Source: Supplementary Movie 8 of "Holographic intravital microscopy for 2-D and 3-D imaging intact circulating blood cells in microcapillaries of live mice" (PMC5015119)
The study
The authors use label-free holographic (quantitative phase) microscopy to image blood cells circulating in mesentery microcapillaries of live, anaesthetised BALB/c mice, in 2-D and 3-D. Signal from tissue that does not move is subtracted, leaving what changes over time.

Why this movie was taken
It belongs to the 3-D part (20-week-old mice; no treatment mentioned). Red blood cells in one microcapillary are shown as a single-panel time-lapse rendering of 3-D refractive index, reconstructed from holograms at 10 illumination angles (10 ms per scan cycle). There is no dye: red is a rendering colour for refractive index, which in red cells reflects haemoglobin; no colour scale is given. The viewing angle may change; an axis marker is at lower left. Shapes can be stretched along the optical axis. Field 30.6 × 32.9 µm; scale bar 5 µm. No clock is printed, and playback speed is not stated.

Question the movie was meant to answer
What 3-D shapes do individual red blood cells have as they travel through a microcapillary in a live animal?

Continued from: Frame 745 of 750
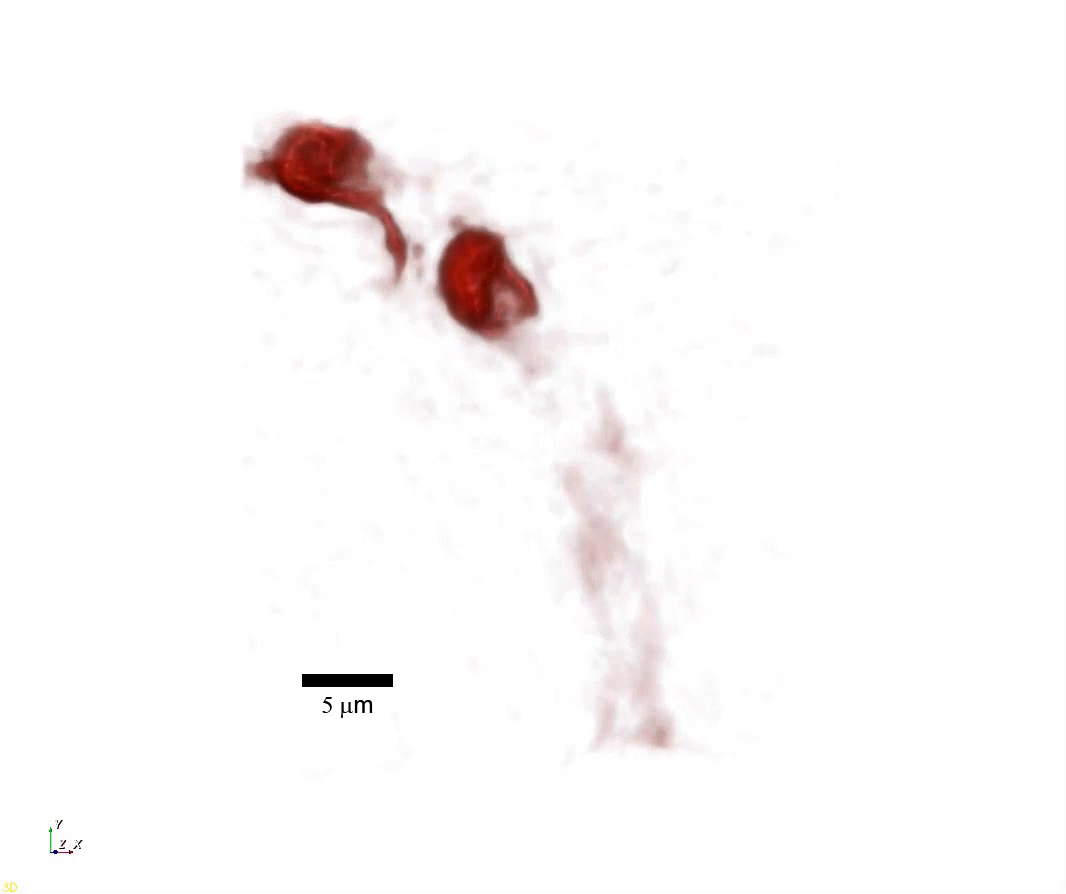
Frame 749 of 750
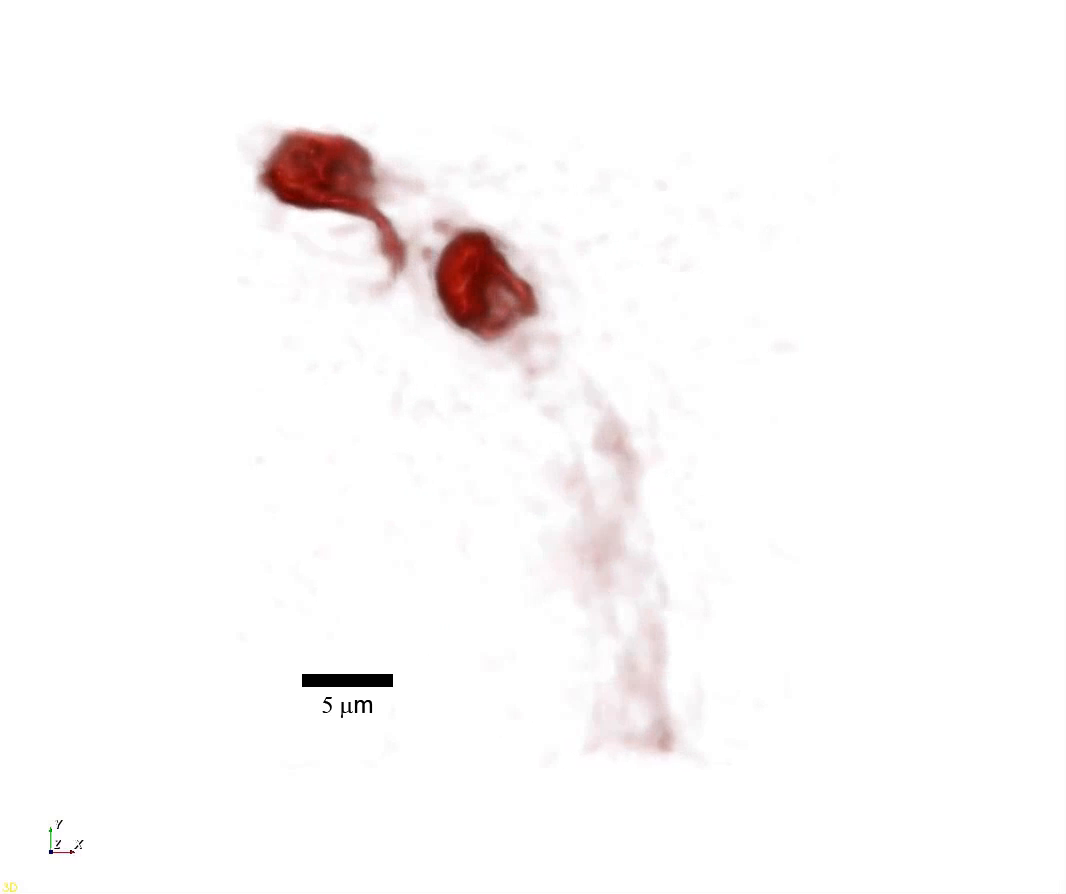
The red cells do not advance or reshape; the last few degrees of turning bring the same held moment fully face-on, with the pair still about 11 µm apart. The follower keeps its thick inner limb and thin outer limb around a pale rear hollow, so its lopsided bowl or skewed parachute form holds in this view. The leader's tail still touches its body, but lies along the stretch of inner wall marked by the fixed strip, so it is probably mostly wall signal and does not by itself make this cell a slipper.

The leader's front knob, which stuck out about 1.5 µm, now falls almost flush with the body. It therefore lies at another depth and may be a membrane fold or a part cut by the volume's edge. The faint cap on the follower's front separates slightly as the view turns, so it is probably not part of that cell; its identity is unknown.

The movie ends with two neighbouring cells folded around hollows of different form in one capillary, with a plasma gap behind them.

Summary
Red blood cells cross this mesenteric capillary in near single file because each almost fills it. Their flexible membranes and surplus surface area let them fold under plasma drag and wall confinement, as known from other capillaries. Flow is held while one cell is viewed from several sides (frames 1–121), and then cells move toward the vessel's upper end. Four cells close into a train and leave by about frames 247–251, so mostly plasma remains until a new cell enters at frame 259. Three cells are present when flow is again held for turning (about frames 331–451). Short convoys pass around frame 507, followed by more isolated cells by frame 597. The last pair draws together, then is turned without reshaping from frame 631 to the end. The real flow shown lasts only about 1 s (100 volumes at 10 ms, matching the clock on the paper's slice movie of the same cells). Thirteen cells pass or enter in that time, typically at 250–300 µm/s before the exit. Red-cell delivery, and probably oxygen supply, is therefore uneven, with red-cell-free gaps up to roughly 0.1 s long.

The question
The movie answers partly. The red cells are elongated and folded, mostly 5–8 µm long and 3.5–5 µm wide face-on, with no resting biconcave disc clearly seen. They range from cups and arches around a rear hollow, resembling skewed parachutes (frames 1, 157, 597, 749), to hooks with one long trailing limb, resembling slippers (frames 183, 459). Neighbours differ, and one cell passes from arch to near-ring and back (frames 597–629), through folding or rotation. In wider channels in vitro, slippers dominate only above about 5 mm/s (PMC10994673). These cells are more than ten times slower, so the bend and off-centre entry probably explain their asymmetry better than speed. Turned views support asymmetric bowls or troughs (frames 95, 377, 421, 651), but their roughly 7 µm depth is exaggerated by optical-axis stretch. Cells also move 2–4 µm during each scan, so thin features such as the front spikes near the bend are uncertain. The last cell's long tail coincides with a fixed strip on the inner wall and is probably not membrane.

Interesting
First, cells far apart in the vessel slow and speed up together, roughly two- to threefold within a few tens of milliseconds (frames 195–205, 471–491). I am fairly confident of this. Its cause is open: the swings show no clear rhythm in 1 s, so the heartbeat, known to reach mouse capillaries (PMC6516827), and plugs in neighbouring branches are both possible. Recording an electrocardiogram with longer imaging would separate them.

Second, most cells also slow near the exit, from nearly 300 to about 110–170 µm/s, and trains gather there (frames 183–247, 459–485, 597–629). The path swept by the cells widens just before this, from about 3.6 to 4.2 µm, which fits. However, three successive cells crossed at 230–270 µm/s (frames 507–545), and travel in depth or clipping would look similar, so confidence in the cause is low. Tracking cells in 3-D while measuring lumen width would test it.

Third, bodies 1–2 µm across travel in the plasma gaps at about 200–270 µm/s, like the red cells, and slower near the exit and outer wall (frames 187–259, 549–597). Their lower refractive index, about 1.36–1.38 against 1.39–1.42, fits platelets, though small objects are also read too low. Confidence is moderate; labelling platelets with anti-GPIbβ antibody during the same imaging would test this.

